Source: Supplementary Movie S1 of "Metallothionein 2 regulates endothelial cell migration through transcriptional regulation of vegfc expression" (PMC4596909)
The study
The authors reduce or remove Mt2 in zebrafish embryos with antisense morpholinos or TALEN mutations, film the developing vessels, and test whether and how Mt2 affects endothelial cells and angiogenesis.

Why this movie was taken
It is the control for a matching movie of mt2 morpholino-injected embryos. The embryo was injected with a standard control morpholino. It carries Tg(kdrl:EGFP)s843, so endothelial cells are green. The view is the region of the head where the primordial hindbrain channel (PHBC), a vessel, develops; the lateral dorsal aorta (LDA) is also followed in this region. Structures are not labelled in the frames. Single panel; a confocal stack was taken every 15 min, from 17 to 30 h post-fertilization (52 frames). No clock is printed. Scale bar 30 µm.

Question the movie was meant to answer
How do endothelial cells in this region behave over time in a control embryo, and what vessel pattern do they make?

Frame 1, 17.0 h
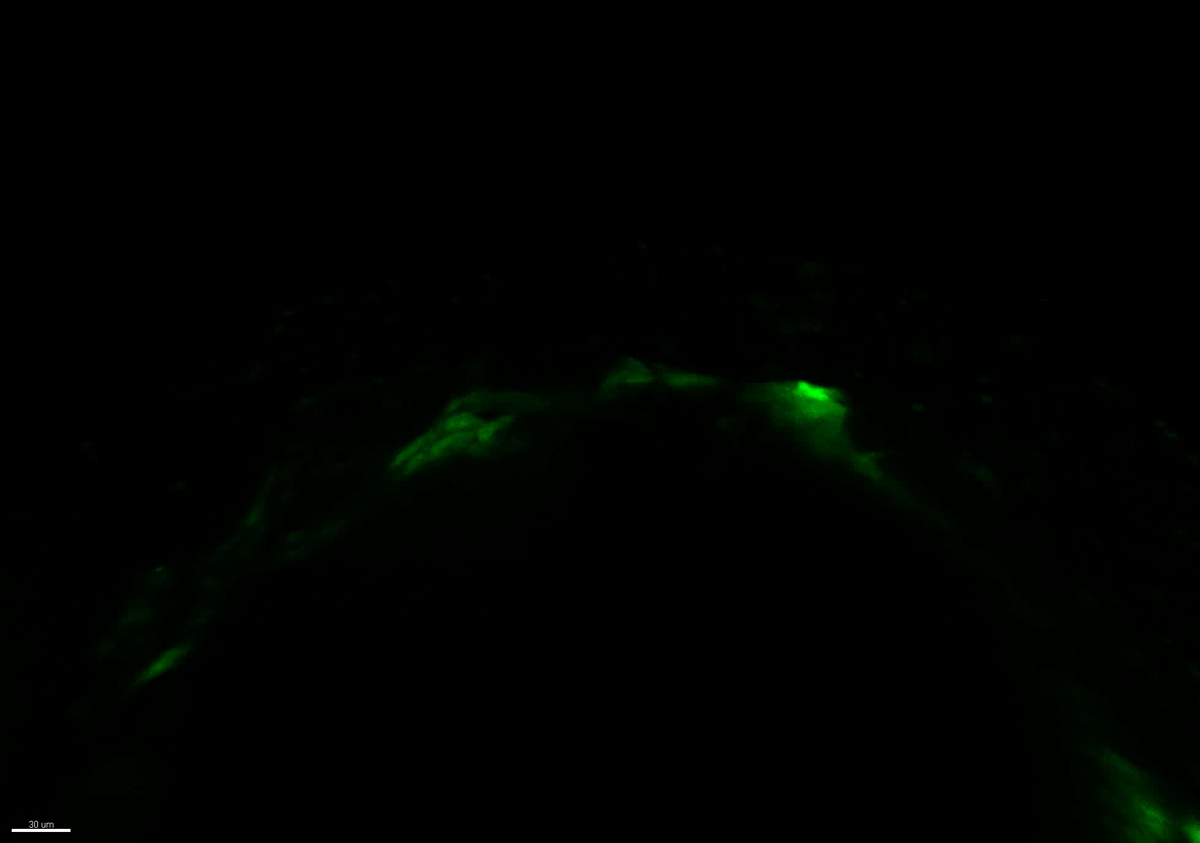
The endothelial cells that will build the hindbrain vessels are still separate groups of angioblasts, not yet a vessel network. The kdrl promoter, from a VEGF receptor gene, drives EGFP in these cells, and at 17 h the signal lies in discontinuous clusters and thin strands arched over a dark area, probably the yolk. Three groups near the top of the arch are strongest, and a further one lies at its far end. Some cells are already elongated and joined in narrow, branching chains, as in the close-up, which suggests that they are migrating or beginning to align into cords. The faint specks in the surrounding tissue are too weak to call endothelial.

In zebrafish, cranial angioblasts arise in the anterior lateral mesoderm, migrate, and coalesce into the LDA, an artery, and the PHBC, a vein beside the hindbrain; sprouts from the PHBC later vascularise the hindbrain. The guidance cue should be left open: trunk angioblasts reach the midline without VEGF signalling and rely on Apelin receptors [PMC4468421]. Flow usually begins at about 24 to 26 h, so this early assembly does not depend on it.

Mt2 is a small protein that binds zinc and copper and buffers oxidants. It should be intact here, so this embryo gives the normal timing and routes of migration against which Mt2 loss can be judged. No vessel is complete, but the cells along the yolk are probably future artery: in another flk1 reporter line only arterial parts of the head network glow at 18 somites, and the vein-forming cluster lights up later [PMC5405983].

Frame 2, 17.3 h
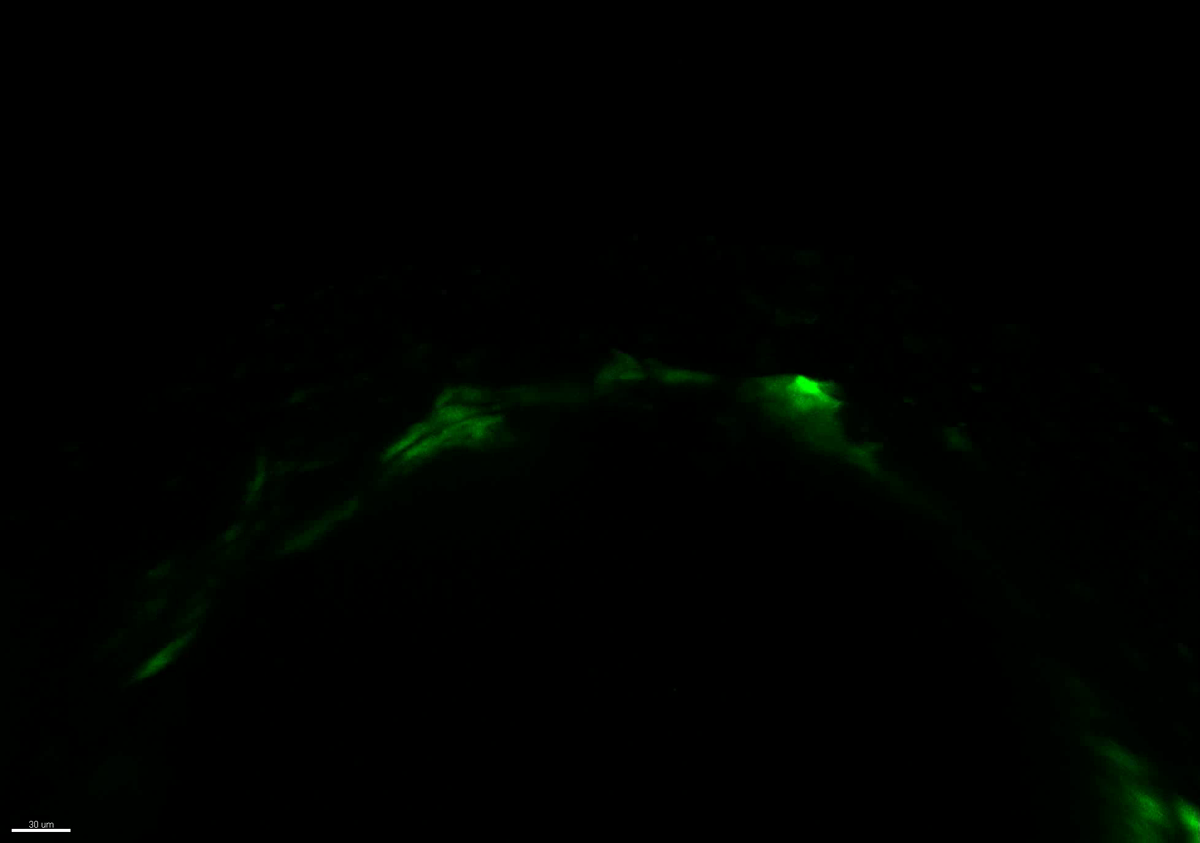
The angioblasts are starting to close the gaps between their groups, mainly on one side of the arch. The thin strand leaving the large multi-stranded group now carries clearer EGFP up to the small pair of cells at the crest, where only a very faint link showed before. This is probably a cell or process lengthening along the arch, although a cell moving into focus or gaining reporter would look similar. The nearer cell of that pair now has a sharper point directed away from the presumed yolk, which may be a protrusion sampling its surroundings. A branched cell farther down the same side also shows a thin side process more clearly.

The brightest group beyond the crest keeps its shape and remains separate from the pair. Its slight shift is shared by neighbouring cells, so it is more likely tissue movement or drift than migration. EGFP also rises in the cells at the far end of the arch. No lumen or identifiable vessel is visible.

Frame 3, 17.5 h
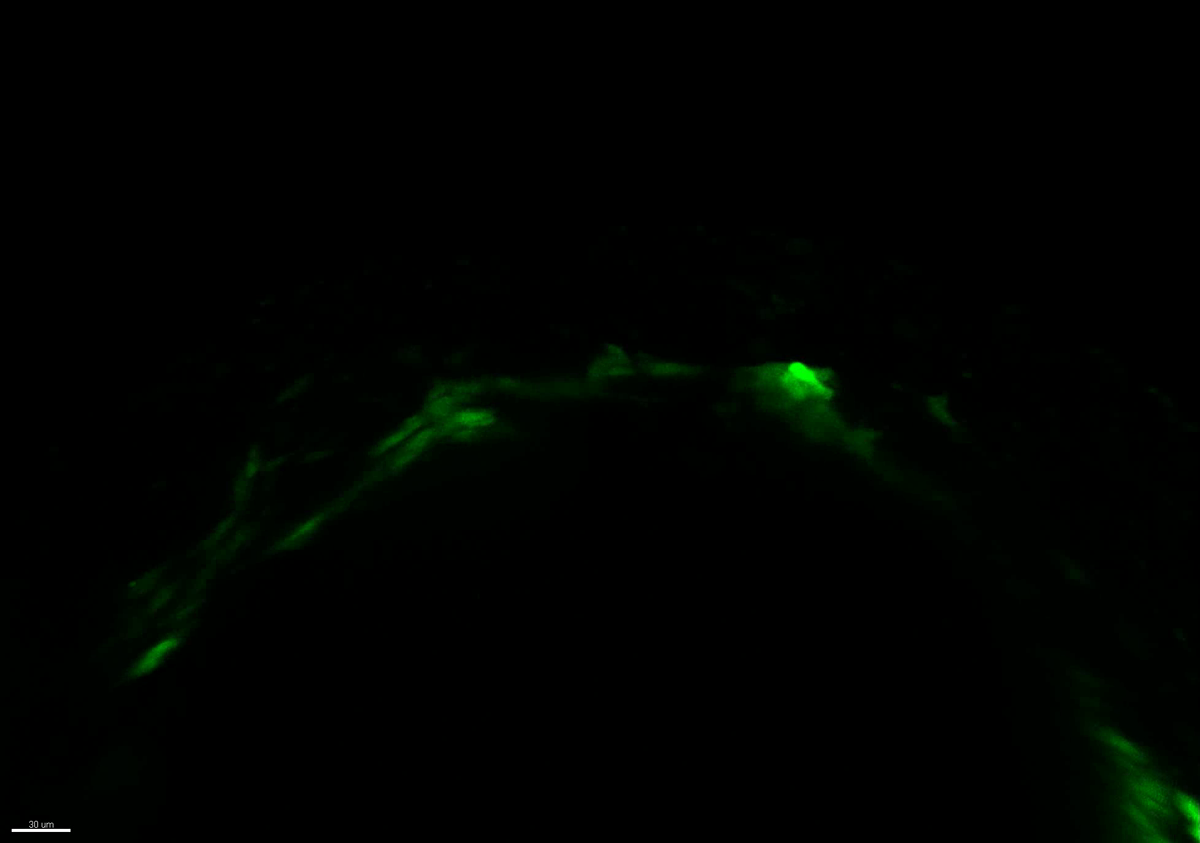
The angioblasts keep aligning into cords, again most clearly on the side where the gaps had begun to close. The link from the multi-stranded group to the crest pair persists, which favours a real cell process over a brief flicker. Below that group, a thin EGFP-positive strand now runs more continuously to the spindle-shaped cell on its yolk-facing side. Cell elongation is the probable cause, though a small focus change could also reveal it.

The brightest group changes its outline slightly, with a small lobe more distinct beside its core, perhaps from cells rearranging or protruding. It and the crest pair shift together by a similar amount, as expected for tissue movement, and the gap between them stays open.

The isolated cell beyond the group is migrating on its own. It is brighter and has moved about 18 µm away from the presumed yolk in 15 min, after a similar step in the interval before, while the groups around it shift by about 5 µm or less. Two steps in one direction and well beyond the shared drift fit an angioblast leaving the yolk-side track, at a little over 1 µm per minute. The cell is very faint at the start, so its identity over the first step is less certain. No lumen is visible.

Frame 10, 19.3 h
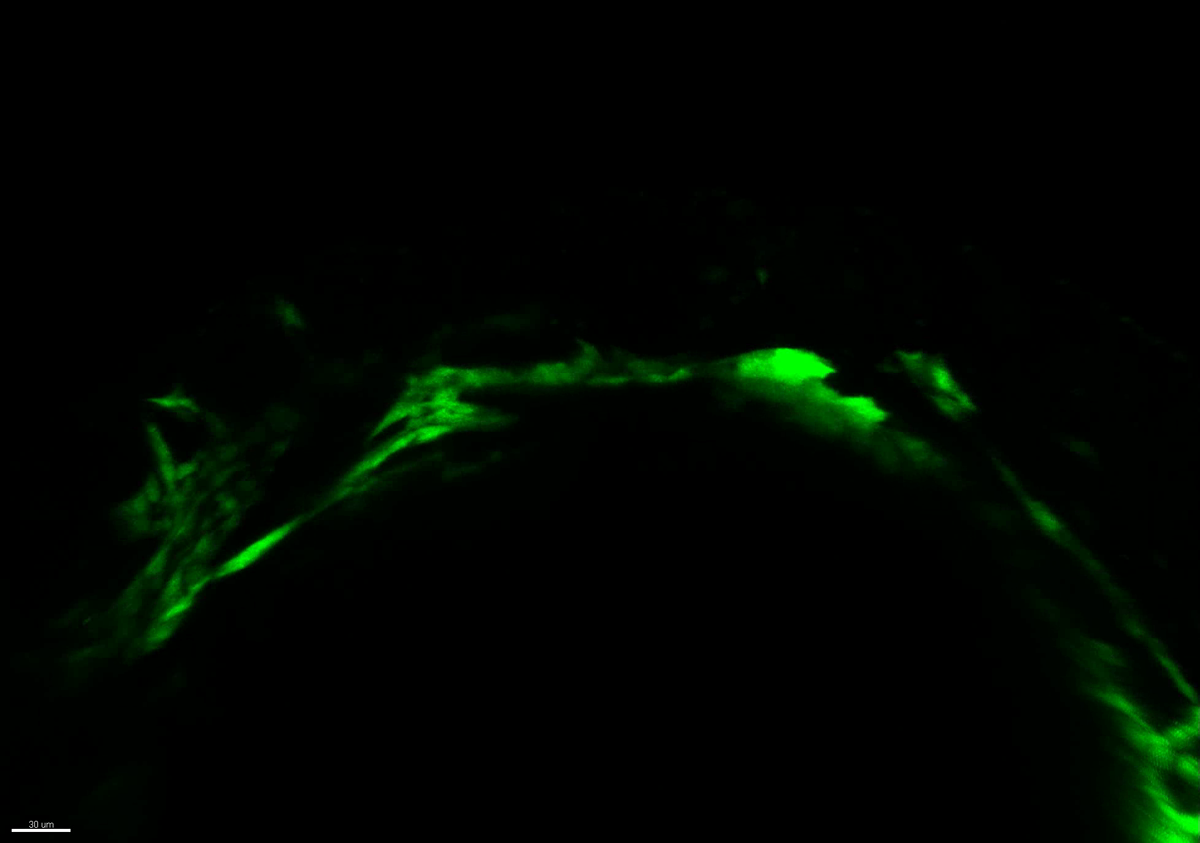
The angioblasts are now joining into longer cords on both sides of the arch, while some cells move out of the groups. Beyond the brightest group, a row of faint, separate cells brightens and elongates end to end until it forms a second strand outside the yolk-side one, reaching the far-end cells. The strand's other tip almost meets the isolated cell. That cell stopped advancing by about 17.8 h; since then it has extended and reshaped protrusions roughly in place, as if its short migration had ended at a chosen site.

The gap between the crest pair and the brightest group has narrowed to an almost continuous link. On the near side, the spindle-shaped cell lengthens and joins the lower group, whose cells spread away from the presumed yolk; one separate cell travels steadily along its outer edge. From about 18.5 h a further faint cell lights up farther from the yolk, above the space between the lower and multi-stranded groups. Guided migration and new cell contacts could explain this, but the movie does not report the cue.

EGFP rises broadly, probably as reporter accumulates, so some apparent growth may be cells becoming detectable. The yolk-side strand could be the early LDA and the outer one part of the PHBC track, but this is a guess. The open spaces in the far-end mesh lie between strands and are not evidence of lumens.

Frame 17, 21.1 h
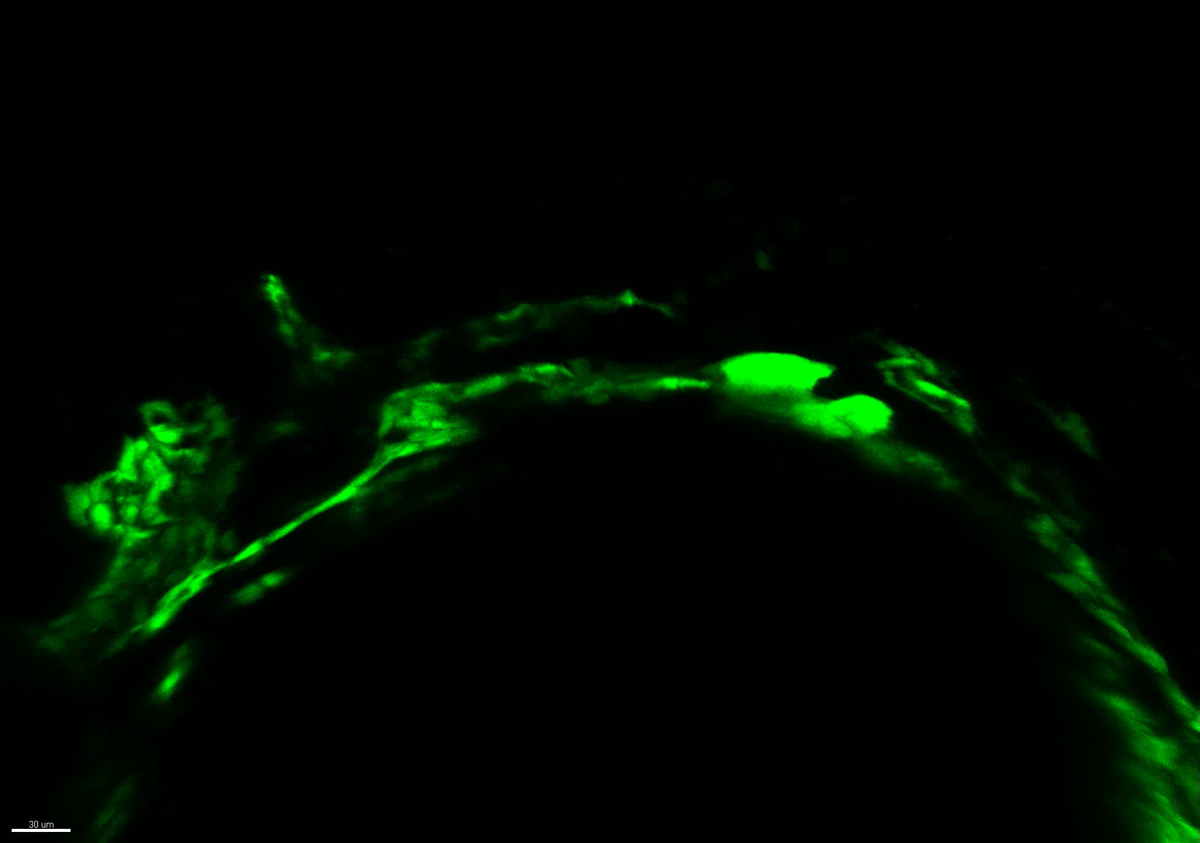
The angioblasts are consolidating the yolk-side cord while a second tier forms on its outer side. On the near side, the bright spindle cell thins and spreads along its track, leaving a narrow, continuous strand between the lower and multi-stranded groups. Tension and cell elongation could produce this, but cells also seem to be sliding along it. The crest cells now meet the brightest group, which compacts into two smooth lobes.

The outer tier starts from two pieces. The faint cell that lit up at about 18.5 h has become an upright strand with a broadening base, and from about 20 h a thin process joins that base to a barely detectable strand that brightens and reaches along the crest, ending in a fine tip like that of a migrating endothelial cell. This could be the early PHBC growing from the base of an upright vein, with the inner cord the LDA.

The lower group's outer cells, including the former separate cell, gather from about 20 h into a bright, looped cluster; its dark spaces need not be lumens. In other zebrafish a vein-forming cluster, the primordial midbrain channel (PMBC), lights up at about this stage between eye and ear [PMC5405983], and the middle cerebral vein (MCeV) rises where the PMBC meets the PHBC [PMC13078597]. The looped cluster is therefore probably the PMBC, the upright strand the MCeV, and the near side the head end. Scattered cells appear on the cord's yolk side, while the far-end strand thickens into parallel strands. Cell recruitment and rising EGFP probably both contribute.

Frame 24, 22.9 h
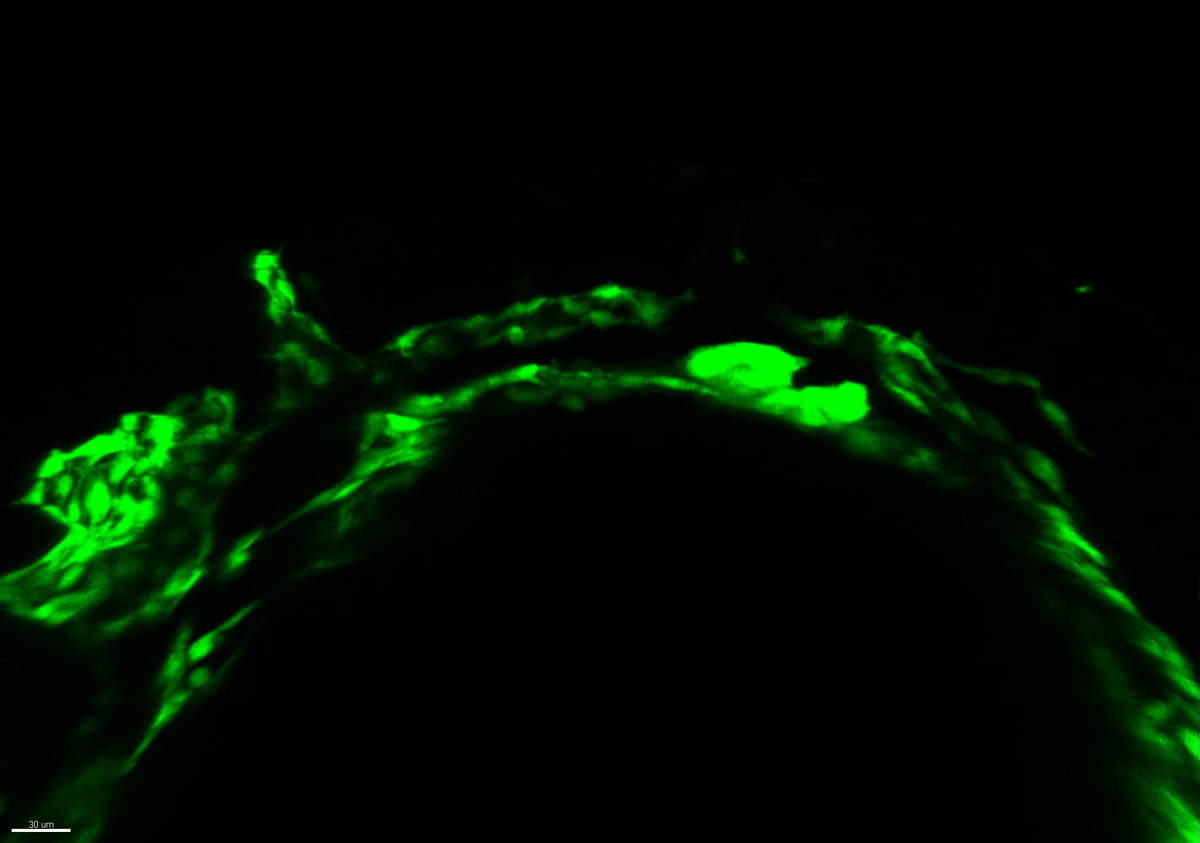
The endothelial cells are now building the outer tier into a more continuous cord. The crest strand brightens from a fine line into two parallel rails with cross-links, while cells in the far-side mesh elongate toward its tip, and the dim gap between them narrows from about 80 to 30 µm. Most of this happens before about 22 h; after that the crest tip nearly stops. Cell recruitment and rearrangement probably drive the advance. It strengthens the guess that this is the early PHBC, but the space between the rails is not proof of a lumen. From about 22.9 h a second, dimmer process hangs from the tip of the upright strand, as if the presumed MCeV were turning over into deeper tissue.

The inner near-side cord is less stable: its taut strand thins and, from about 22.1 h, shows a gap beside the lower group. Cells may have slid apart, or the link may have left focus.

On the yolk side, scattered cells align into spindle chains. A bright cell beside the gap rounds up briefly, and another seems to travel about 40 µm in 15 min, fast for endothelium. The fast one might be a primitive macrophage retaining EGFP; the round one could be that or an endothelial cell dividing.

The looped cluster becomes brighter and more densely packed, as expected if PMBC angioblasts are still gathering.

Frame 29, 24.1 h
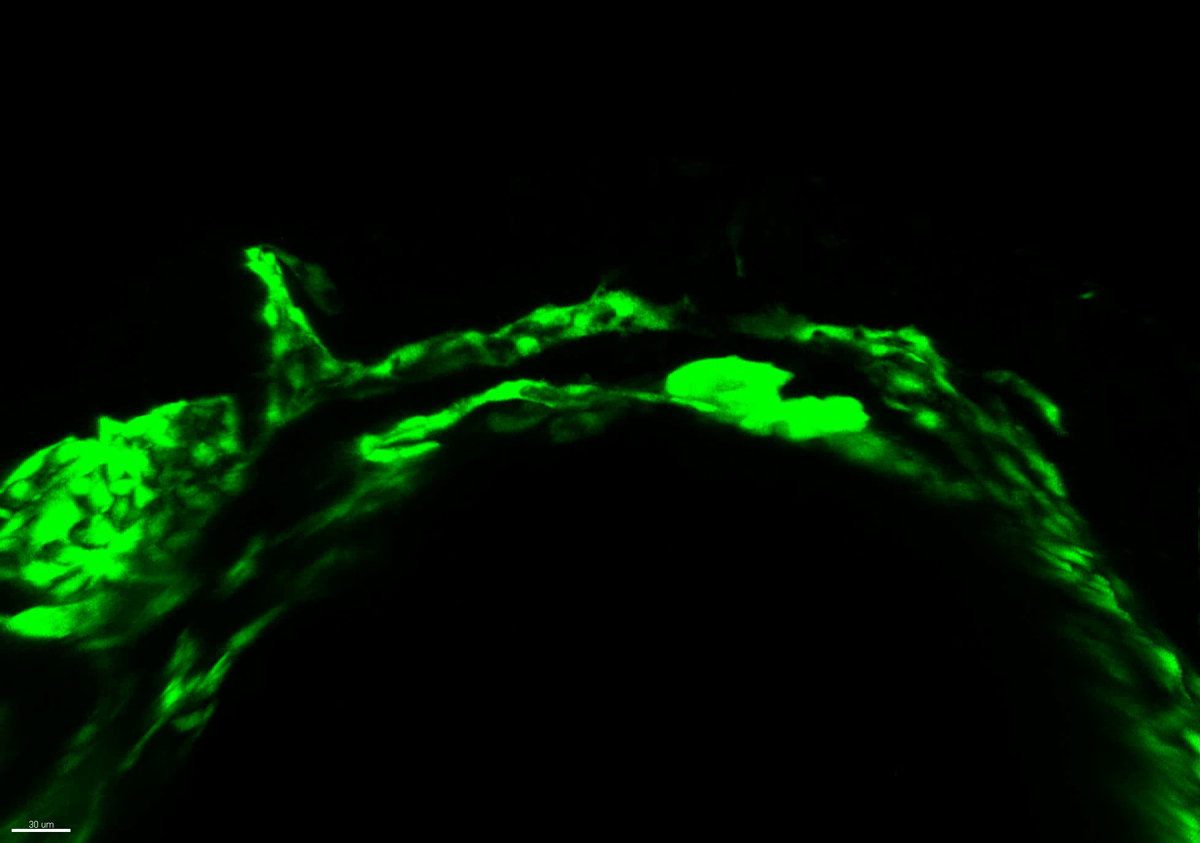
The endothelial cells are thickening the outer tier while its last gap waits. The upright near-side strand broadens into a triangle, and the thin link from its base to the crest rails fills in as the rails' cells pack into a thicker, brighter cord with small dark spaces and short spikes, probably filopodia. Faint EGFP now extends from the far-side mesh toward the crest tip, but a dim gap of nearly 30 µm remains, about as wide as at 22.9 h. This fits cells recruited and rearranging from both ends before they make contact, and supports the early PHBC guess. The spaces could be early lumens or simply unlabelled gaps between cells. The dim process hanging from the upright strand's tip lengthens to about 50 µm, so this strand is adding a branch. Farther out, a thin far-side link fades, so not every contact persists.

The inner cord remains separate. Its multi-stranded part resolves into two strands around a slit, while its near-side link stays weak. On the yolk side, spindle cells lengthen into a chain.

The looped cluster fills its notch with tightly packed cells by about 23.4 h, then spreads toward the base of the upright strand, to which a thin strand has connected it since about 22 h. That connection fits a PMBC joining the PHBC and MCeV.

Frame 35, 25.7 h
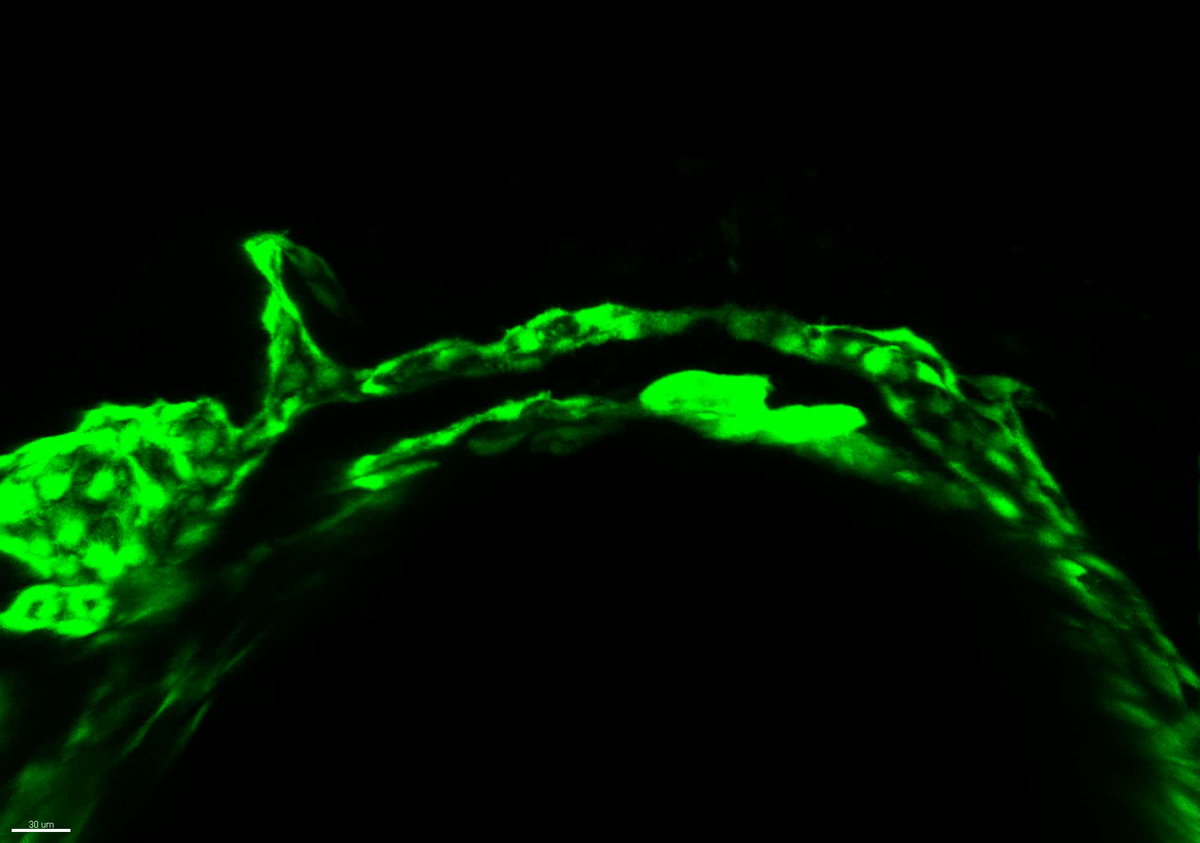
The endothelial cells have closed the outer tier into one continuous cord. Cells from the crest and far-side mesh meet across the last gap: the dim stretch shrinks from about 30 µm at 24.4 h to about 10 µm at 25.4 h and is bridged at 25.7 h, by a join at first only about 4 µm thick. The thin strand between the triangle's base and the looped cluster also thickens from about 25.2 h. This end-to-end joining, probably by migrating cells forming new junctions, strengthens the PHBC guess and links it to the presumed PMBC. Dark spaces flanked by brighter walls persist in the cord and could be early lumens; perfusion cannot be seen.

The looped cluster loosens, showing rounded bright bodies in a dimmer network, as if cells were flattening around their nuclei. Its lower lobe changes from solid to ring-like, perhaps a cavity opening.

A likely heartbeat begins nearby. From about 24.4 to 24.6 h, EGFP-positive tissue along the yolk edge below the cluster shows fine comb-like ripples, absent at 24.1 h and absent from neighbouring cells in the same frames. Tissue moving back and forth while it is scanned would do this, so the heart probably lies there, at the edge of the view.

The inner cord stays separate and its slit narrows, while the yolk-side spindle chain fades, through dispersal or loss of focus.

